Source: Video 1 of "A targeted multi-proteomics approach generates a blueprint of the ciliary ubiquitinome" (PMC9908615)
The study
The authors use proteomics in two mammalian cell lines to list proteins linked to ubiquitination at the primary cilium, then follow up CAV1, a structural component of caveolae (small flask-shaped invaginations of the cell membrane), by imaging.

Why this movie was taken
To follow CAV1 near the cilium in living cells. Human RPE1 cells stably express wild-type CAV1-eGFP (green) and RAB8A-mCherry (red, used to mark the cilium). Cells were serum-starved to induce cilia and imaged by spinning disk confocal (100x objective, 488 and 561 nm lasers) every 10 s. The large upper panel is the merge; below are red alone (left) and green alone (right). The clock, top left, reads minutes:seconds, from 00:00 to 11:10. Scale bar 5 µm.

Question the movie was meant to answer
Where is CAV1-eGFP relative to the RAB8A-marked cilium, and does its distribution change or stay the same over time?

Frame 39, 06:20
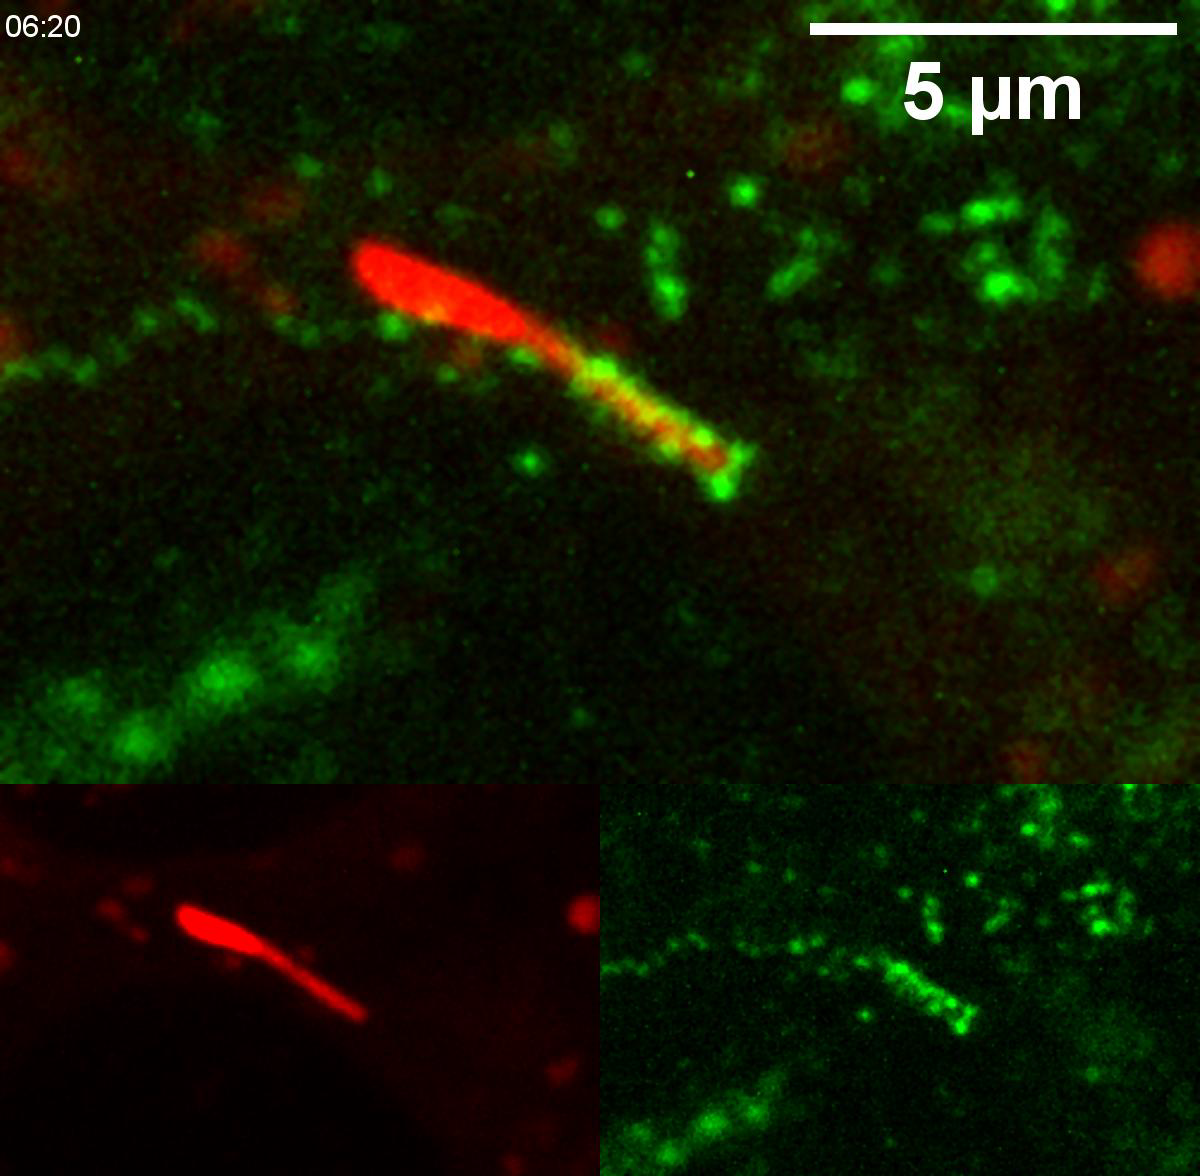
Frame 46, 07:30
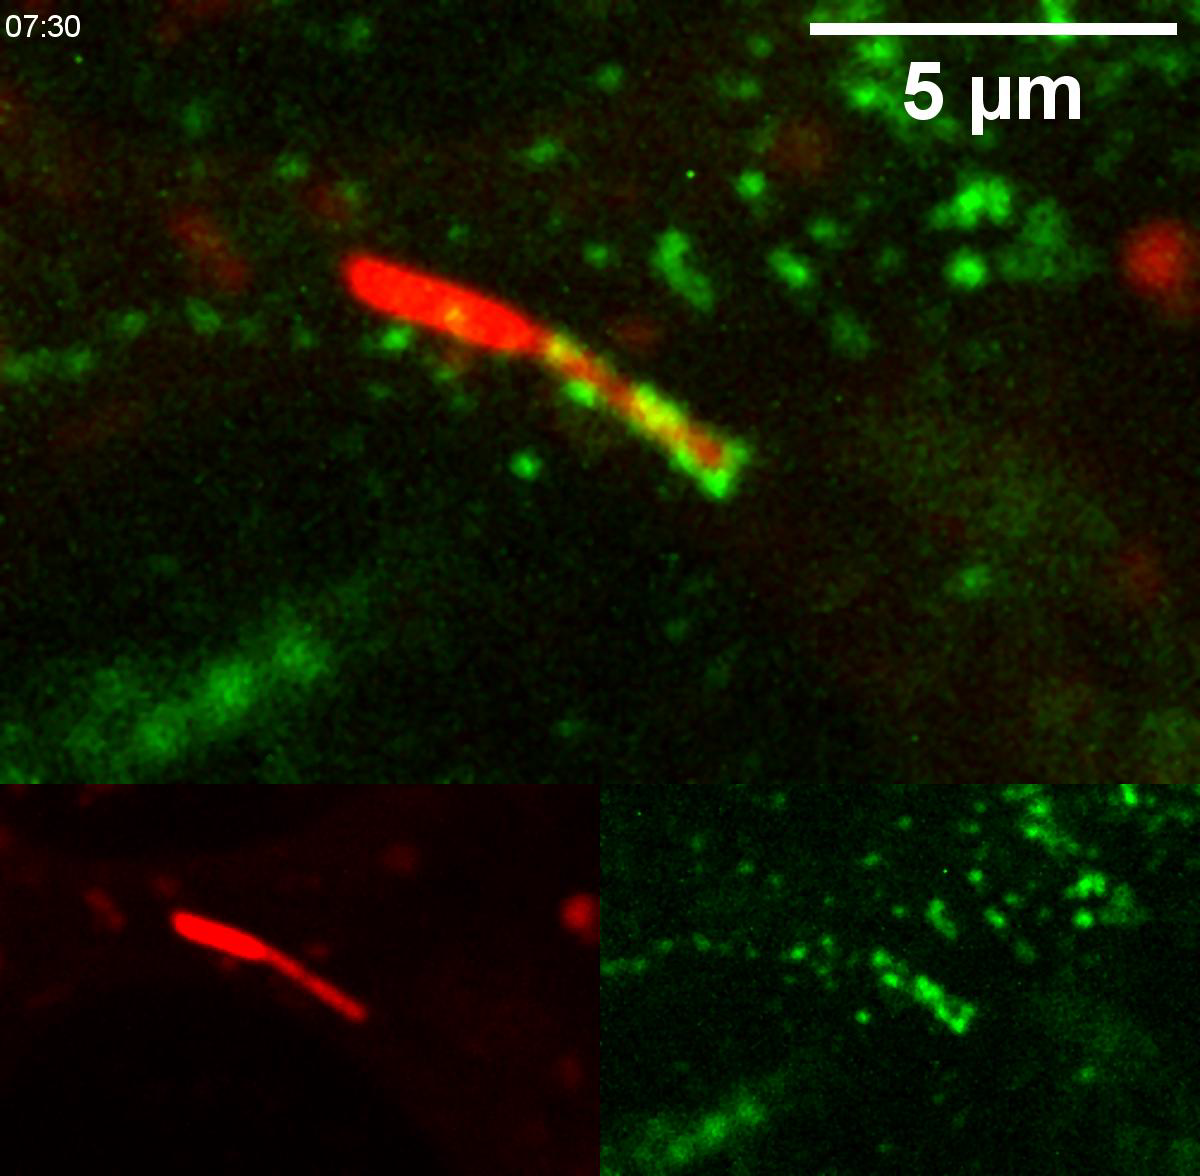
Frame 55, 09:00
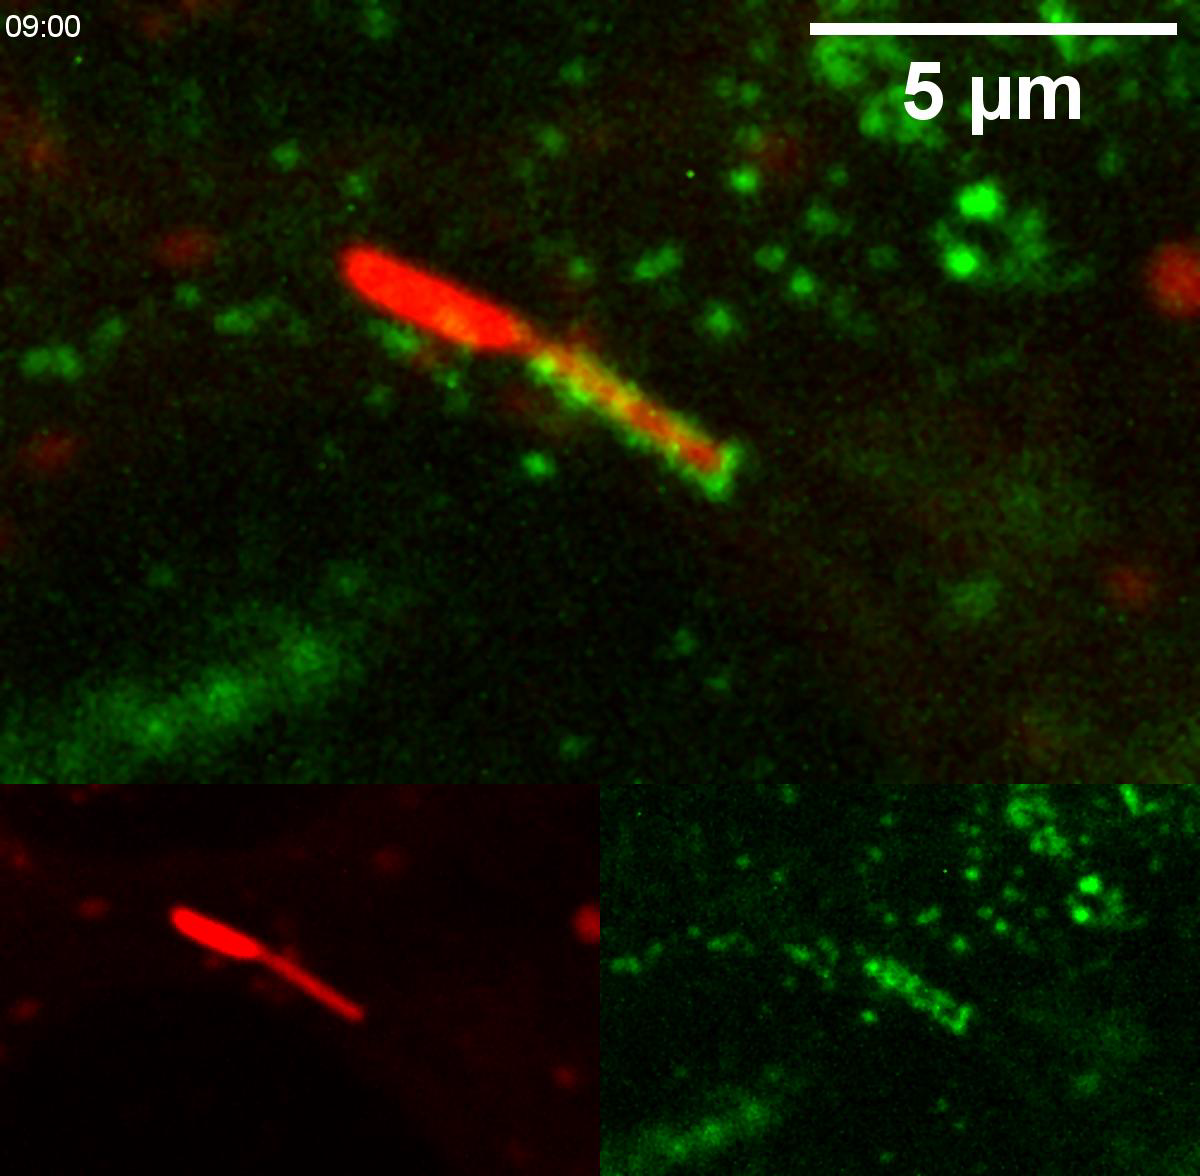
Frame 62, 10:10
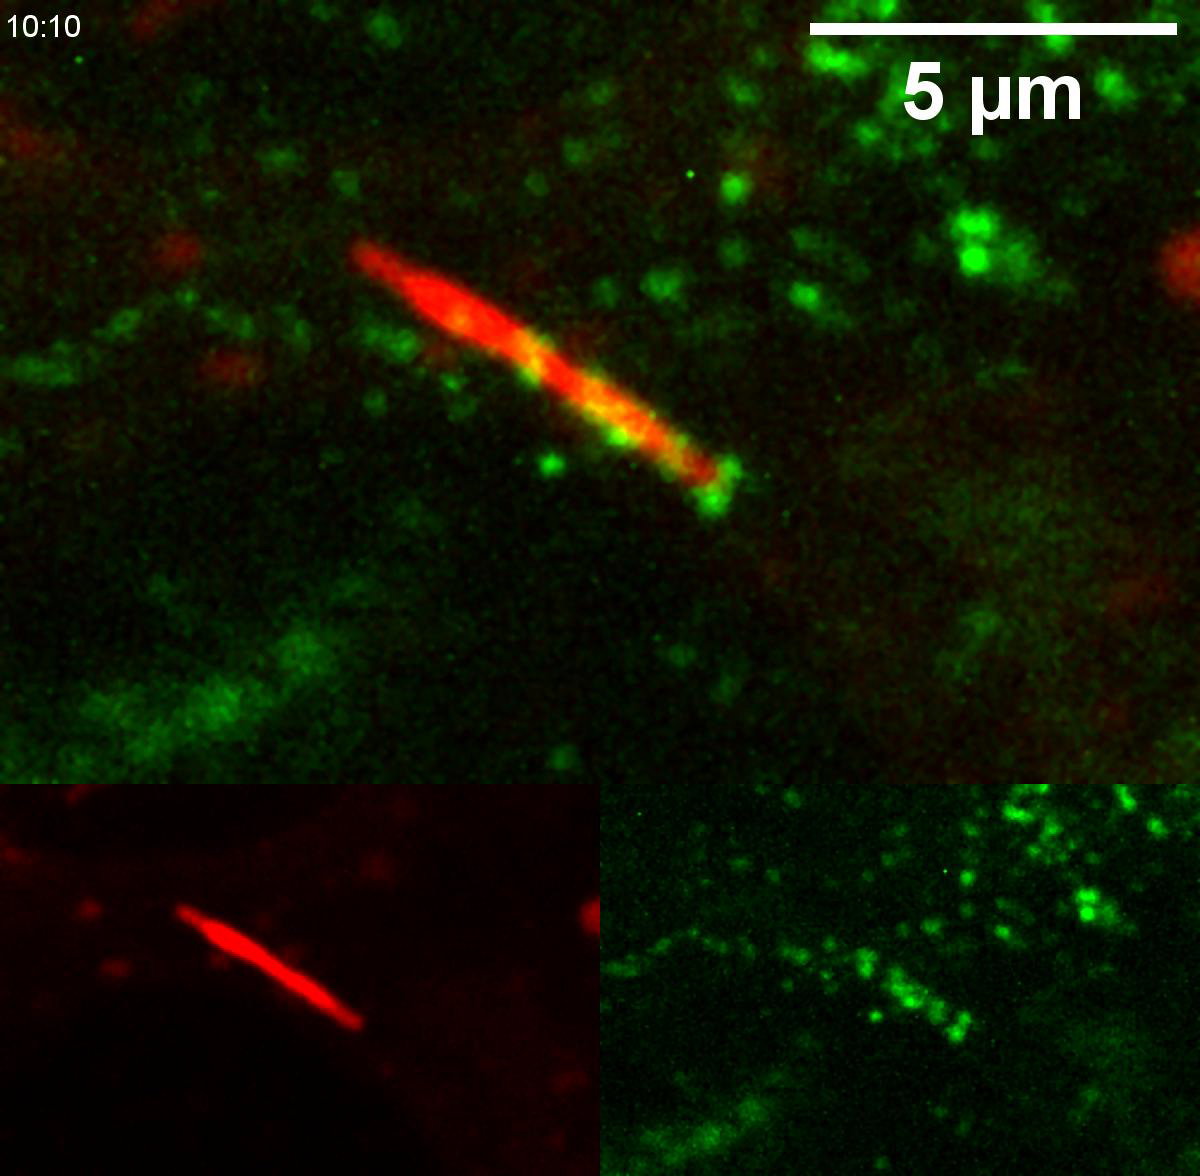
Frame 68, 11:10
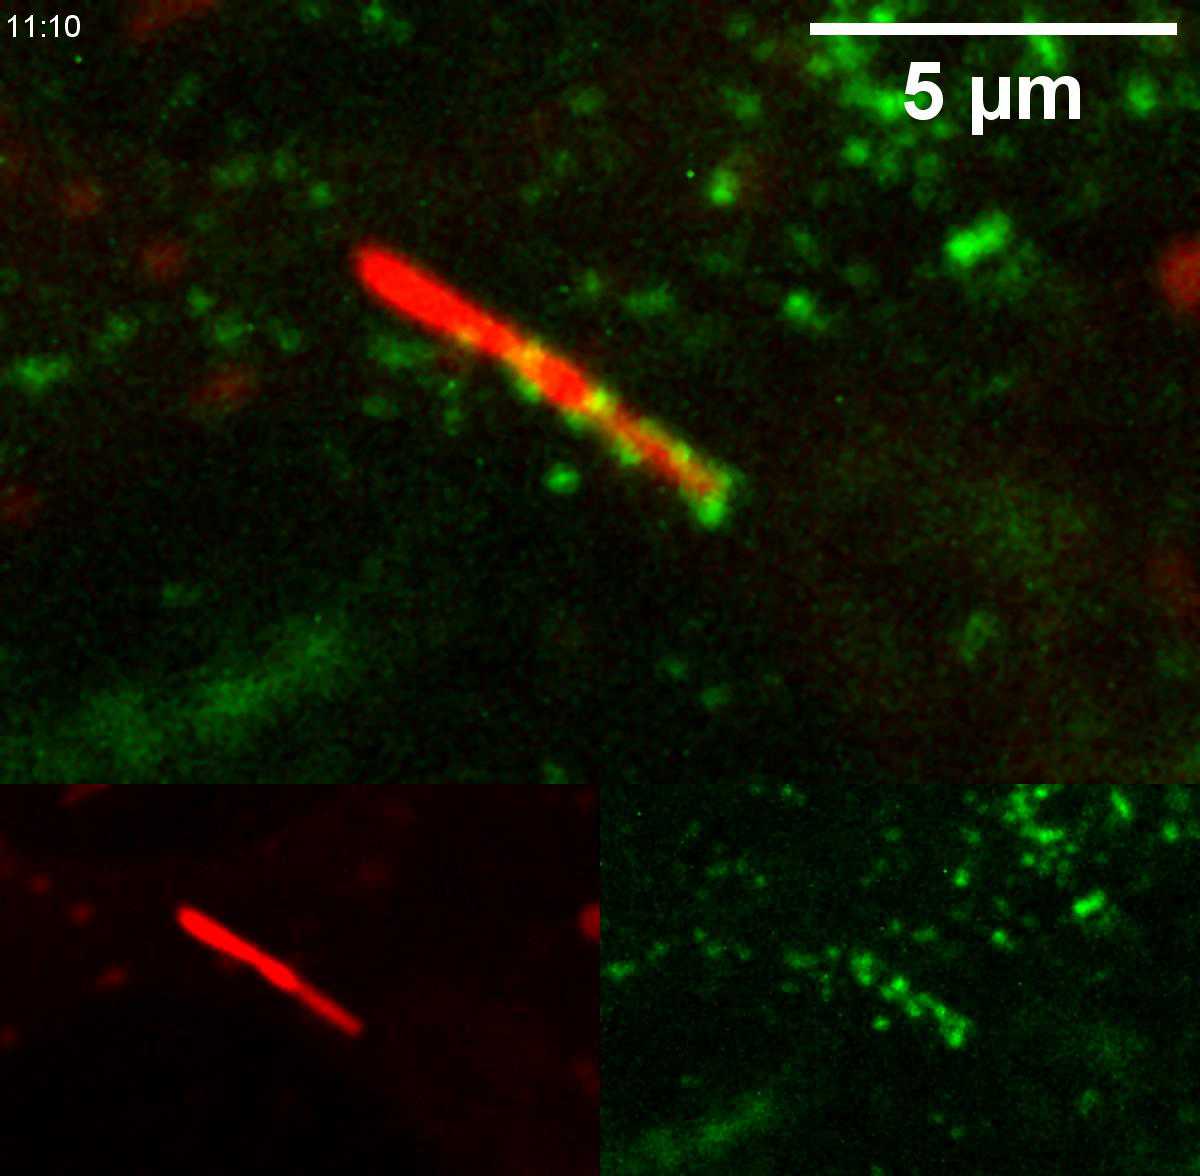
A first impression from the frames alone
One bulge splits into two swellings with CAV1 at both constrictions. Seen: after the late switches, part of the RAB8A stays behind as a swelling about 1 µm long inside the sheath, distinct by 11:00-11:10, with CAV1 at each narrow point. At 10:10 CAV1 groups also separate stretches of thick RAB8A. Known: membrane tubes under tension can pearl, and caveolar proteins associate with curved membrane. Inference: CAV1 assemblies may act as collars that pin the constrictions, or may settle where the membrane narrows. The thin CAV1-poor stretch at 00:10-00:50 shows that narrowing does not need visible CAV1.

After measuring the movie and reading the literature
Ciliary swelling splits; caveolin collar not supported
In one living human cell, a bright, thicker-looking stretch of the primary cilium slid toward the base and left a second small swelling next to clusters of the membrane protein caveolin-1, but an earlier slide of the same cilium also pinched near the outer site in 4 of 4 frames with almost no caveolin-1 there, so a caveolin collar is not supported.

Tests that cannot be run come first: CAV1 or cavin removal, an unsaturated diameter, and more cilia that behave this way. Videos 2 and 3 show no such swelling (0 of 2). Everything below is one cilium.

Seen: the cilium carries a very bright RAB8A stretch, usually distal, and a thin dim part inside the CAV1-lined pocket region. The bright stretch slides toward the base three times (frames 9-12, 57, 62-63) and the tip thins. Focus does not explain it: sharpness is ordinary in these frames and fails only in frame 26. Estimated total red varies by up to about 9% over the last slide, roughly consistent with redistribution, though clipping makes this an estimate. On the last return a lobe about 1 µm long remains near 2.6 µm, cut off at 3.3 µm in frames 66-68 (3 of 3). The first reader saw this correctly. 'Swelling' mixes density with diameter because red is saturated.

The CAV1 match is partial. For it: in frames 66-68 width and CAV1 are anticorrelated (about -0.45, by width or flux), a cluster near 3 µm was there before the deep pinch, and the proximal pinch in frames 9-12 carries CAV1 (0.69-0.91 of sheath level, 4 of 4). Against it: the distal pinch in frames 9-12, at 3.37-3.55 µm, has CAV1 of only 0.02-0.08 (4 of 4 frames, robust to band width); at 10:10, which the reader offered as support, the narrowest internal point is a CAV1 gap (0.14); over all frames the correlation is zero, and 96 detected constrictions have chance CAV1 rank (0.50), though the nine in frames 62-68 rank 0.66. The test would see a consistent 100 nm collar but might miss 30-60 nm.

So visible CAV1 is not required for the distal pinch in one of the two episodes. Whether it helped in the other is untested. What sets the position (axoneme, an unmarked pocket boundary, membrane tension) is inference; the site recurs only within about 0.2-0.3 µm.

The source paper describes dynamic CAV1 at the pocket and, in the passages and Figures 8 and 9, no swelling. The images of Supplementary Figures S3-S4 could not be opened. The nearest known work is PMC7435257: mobile swellings on primary cilia, sometimes several. Ten searches found no report of CAV1 collars on cilia, and this movie does not establish them.

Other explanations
Probabilities are of the main cause of the pinch position in this cilium; the remaining 0.6 is 'not set by visible CAV1' and includes a pocket boundary not marked by CAV1.
1) CAV1 collars pin it: 0.12. For: a cluster near 2.9-3.2 µm already present in frames 60-64, r about -0.45 in 66-68 by width or flux, CAV1 at the proximal pinch in 9-12. Against: 4 of 4 frames in 9-12 pinch distally without CAV1; frame 62; offset of 0.2-0.28 µm. Mean local CAV1 rank at 96 detected constrictions is 0.50, chance; 0.66 for the 9 in frames 62-68, and 0.92 at one of them (4.19 µm, frame 64), both in its favour. The baseline correlation in frames 27-56 over 0.3-3.6 µm is +0.13, against it. Sensitivity: planted dips of 30/60/100 nm give -0.01/-0.14/-0.31, so a weak collar could be missed.
2) CAV1 settles where the membrane is already narrow: 0.06. Against: the cluster precedes the deep pinch.
3) CAV1-marked pocket mouth pinches: 0.12. For: late pinch (3.3 µm) near the CAV1 front (3.4-3.6 µm); edge/front r = 0.56. Against: r of changes 0.16; in 9-12 the front is at 2.0-2.6 µm.
4) Tilt, focus or saturation: 0.10. Against: sharpness unchanged, lobes persist in flux. For: display saturation prevents a true diameter.

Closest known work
Nearest, PMC7435257 (opened at passages): primary cilia carry membrane swellings ('bulbs', cELV) that move up and down the cilium; multiple ones were sometimes seen at the tip during bending. Same: mobile swelling, sometimes more than one. Differs: no CAV1; vesicle-like bulb rather than a 2-3 µm bright stretch. Left as new: only the description of a long RAB8A-bright stretch dividing inside a CAV1-lined region, in one cilium.
PMC6347608 (opened): EHD1/PACSIN traffic and tubules at the RPE1 ciliary pocket within minutes; no collar in passages read.
PMC11980590 (opened): Rab8 in RPE cilia and pocket-linked tubules; no bulge matched.
PMC6362014 (opened): loss of CAV1 lengthens cilia through RhoA; no swelling matched.
PMC10281672 (opened): Cav3 caveolae form rings from which T-tubules emerge; precedent for caveolar rings, in muscle.
PMC9986712 (opened): Rab8 effector on the ciliary sheath, length control.
PMC10235904 (opened): live ciliary imaging review; no such case in passages read.
PMC9859760 (not opened, abstract): CAV1 dolines and membrane curvature.

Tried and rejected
Width/CAV1 correlation with shift null in six windows, repeated at four thresholds and on clipped-fit flux; CAV1 rank at 96 detected constrictions (pooled across frames, not independent); wide-zone edge against CAV1 front; planted-dip sensitivity; CAV1 gap checked with four band widths; Videos 2 and 3. Rejected: repeated frames; focus loss as cause of the slides (my first report stated stable focus before measuring it; a check now measures it). Corrected: the first report said the 4.1 µm CAV1 spot always sits on wide cilium; frame 64 has a constriction at 4.19 µm. Not possible: CAV1 or cavin depletion, super-resolution, true diameter, more cilia with this behaviour.

